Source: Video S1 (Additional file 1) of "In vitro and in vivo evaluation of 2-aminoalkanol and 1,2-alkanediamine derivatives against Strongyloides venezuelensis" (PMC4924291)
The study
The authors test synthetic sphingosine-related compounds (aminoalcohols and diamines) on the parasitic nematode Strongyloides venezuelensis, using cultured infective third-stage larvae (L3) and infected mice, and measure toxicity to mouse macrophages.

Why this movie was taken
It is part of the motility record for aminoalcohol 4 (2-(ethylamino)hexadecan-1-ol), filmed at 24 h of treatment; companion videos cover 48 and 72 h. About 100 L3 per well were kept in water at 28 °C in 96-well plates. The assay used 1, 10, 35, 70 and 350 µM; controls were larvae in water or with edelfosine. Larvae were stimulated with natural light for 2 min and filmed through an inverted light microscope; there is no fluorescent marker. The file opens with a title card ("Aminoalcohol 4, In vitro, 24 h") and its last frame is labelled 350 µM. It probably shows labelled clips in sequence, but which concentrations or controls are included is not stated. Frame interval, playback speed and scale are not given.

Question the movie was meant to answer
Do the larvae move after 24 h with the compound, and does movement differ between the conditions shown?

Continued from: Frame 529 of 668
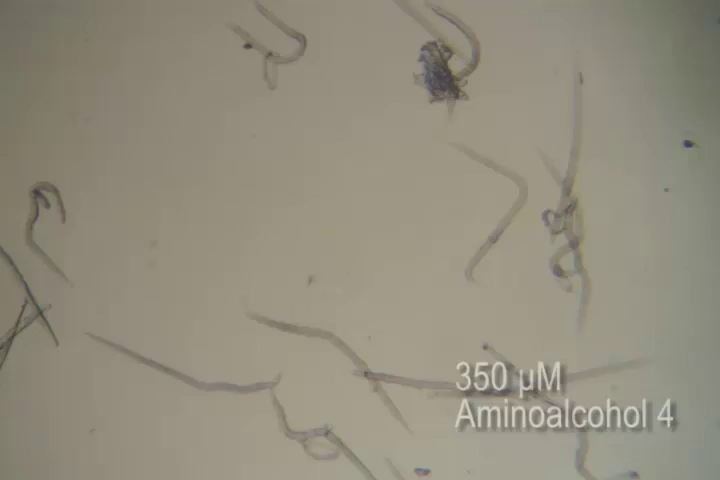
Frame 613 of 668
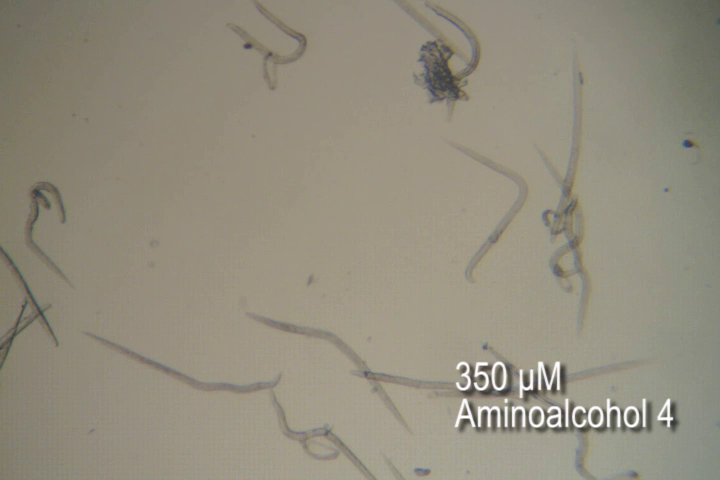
The larvae in 350 µM aminoalcohol 4 show no detectable muscle activity: none bends, uncoils or twitches, and even the fine body tips hold their place. At 70 µM, slow folding was obvious over a shorter stretch of frames, so this points to a stronger effect at the highest dose, although with nothing moving this clip's playback speed cannot be checked. A brief rest is unlikely to explain stillness in every visible animal, which fits widespread death or complete paralysis.

The fixed, local folds favour lost internal pressure over sustained contraction. The angular larva right of centre has a rounded elbow that muscle could have made, but also a small crease across its lower arm, and the larva near the left edge is folded sharply. In the clearer view, many bodies remain pale inside continuous outlines, so soft focus alone does not explain the paleness. Internal tissue may have degraded while the tougher cuticle persisted, perhaps after the compound disrupted cell membranes. The crossed bodies at the left edge are darker and straighter, so visible damage is uneven even though movement is absent throughout.

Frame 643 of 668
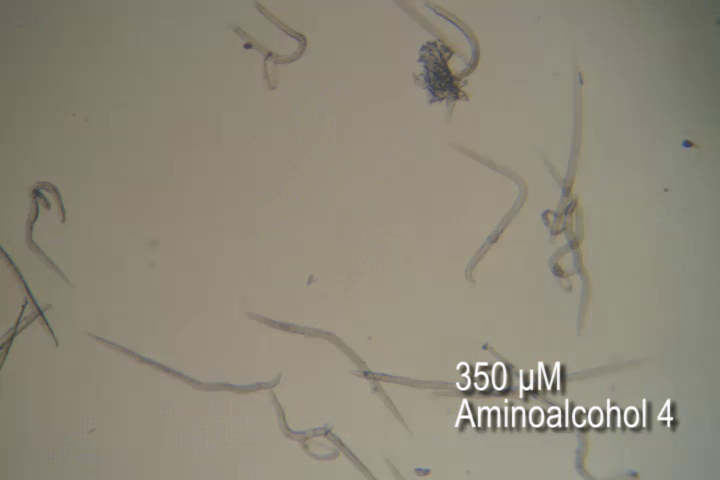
The larvae in 350 µM aminoalcohol 4 remain motionless: every bend, crossing and free tip stays where it was, and the slight fading of the finest tips at the end is image softening, not withdrawal. Extending the stillness makes a shared pause less likely, so widespread death or complete paralysis remains the best reading. Motility alone cannot separate the two; that would take a test such as whether movement returns after the compound is washed out.

Body form leans toward death for some animals. The angular larva right of centre keeps a small dark crease partway along its lower arm, and the knot beside it keeps its thin, crumpled loops. These fit bodies that have lost internal pressure and collapsed, or possibly an emptied cuticle, more than muscle held in contraction. Membrane disruption by the compound could produce this, but the movie shows only the outcome.

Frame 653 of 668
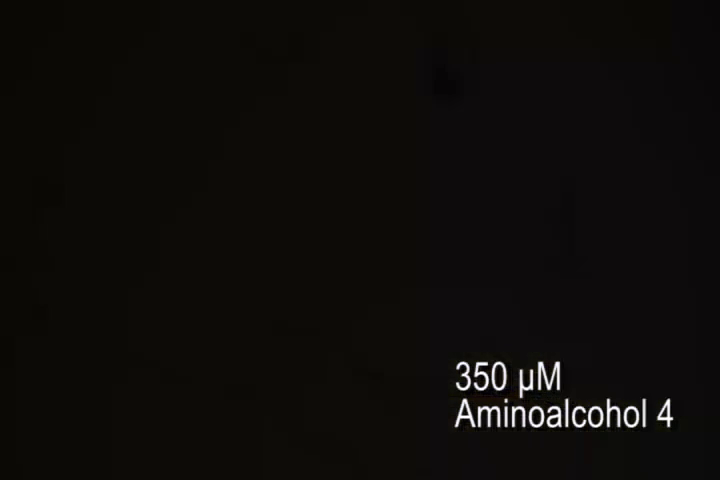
The larvae in 350 µM aminoalcohol 4 show no movement for as long as they can be followed: the angular larva, the crumpled knot and the crossed bodies keep their shapes as the clip fades to black. The loss of their outlines is the fade, not tissue breaking down.

Across the clips, motor function after a day falls with dose. Larvae in water thrash, those at 35 µM are a mix of active and unresponsive animals, those at 70 µM mostly fold slowly or stay still, and none visibly moves at 350 µM. Between 35 and 70 µM the clearest loss is of speed: most larvae at 70 µM still move, but take several times longer over each bend. The pale, collapsed-looking bodies appear only at the top dose, so nerve or muscle function is probably impaired at lower doses than those that destroy body structure. That would fit growing membrane damage as more compound crosses the cuticle, though disturbed sphingolipid metabolism is not excluded. With one small field per dose, the trend is only roughly measured, and death remains an inference.

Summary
Infective *Strongyloides* larvae swim when, as in other nematodes, opposing body-wall muscles alternately shorten against a pressurised body and springy cuticle. After a day in water, most larvae thrash, one completing a bend cycle in about 30 frames, though a few stay still (frames 61–161). In 80 µM edelfosine, many still swim and a minority do not respond (frames 171–267). In 35 µM aminoalcohol 4, some larvae uncoil, sweep or swim intermittently, while others stay straight or gently curved (frames 271–405). At 70 µM, most larvae in view still fold, coil, swing or reopen, but slowly, and others remain still (frames 405–523). At 350 µM, none visibly moves and many bodies are pale and angular, folded or crumpled, until the clip fades to black by frame 653 (frames 529–643).

Muscle and nerve function thus appear to fail progressively with dose, and body structure is visibly lost only at the top dose. Membrane damage is a plausible cause: related sphingosine-like aminoalcohols also inhibit *Strongyloides ratti* larvae and are thought to interact with membrane lipids [PMC11458022]. The movie itself shows only the outcome. Frame numbers cannot be converted to real time, but repeated frames fall in the same pattern from water to 70 µM, so those clips probably share one playback speed.

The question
The movie answers this partly. After 24 h with aminoalcohol 4, larvae still move at 35 µM (frames 271–397) and, more slowly, at 70 µM (frames 405–523), but no movement is visible at 350 µM (frames 529–643). Water controls move vigorously (frames 61–161), and many edelfosine-treated larvae still swim (frames 171–267). The moving larvae at 35 µM change posture nearly as fast as those in water, whereas those at 70 µM are roughly four times slower. One larva there took over 110 frames to fold and reopen. The contrasts of water with 70 and 350 µM are therefore clear. The effect of 35 µM is less secure, because it rests on a seeming excess of still larvae in one small, crowded field per condition. The 1 and 10 µM doses were not seen. Stillness cannot by itself distinguish death from paralysis.

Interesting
1. Pale, folded or crumpled bodies appear only at 350 µM (frames 529–643). They may reflect lost internal pressure and degraded tissue inside a persisting cuticle. In companion movies, larvae in this compound at 350 µM look the same at 48 h, while larvae in aminoalcohol 6 at 350 µM still move at 24 h, so the collapse is not shared by every such compound at this dose. I am moderately confident about collapse, less about its cause. Membrane-impermeant dyes, electron microscopy and a time course could show whether permeability rises before or after movement stops.

2. At 70 µM, one larva keeps one end ringed while its other end moves (frames 457–523). Bends may no longer spread normally along the body, although self-contact or friction could hold the coil. My confidence is low. Curvature tracking at known frame rate, plus a muscle agonist such as levamisole, could help separate poor motor drive from failing muscle.

3. At 35 µM, active, intermittent and unresponsive larvae share one field (frames 271–397). One that arched early later lay almost still, so some stillness is a pause. Uptake, energy reserves or tolerance may vary between individuals. The mixture is clear, but its cause is uncertain because controls also include still larvae. Following individuals through washout, with compound and lipid measurements, could test reversibility and uptake.

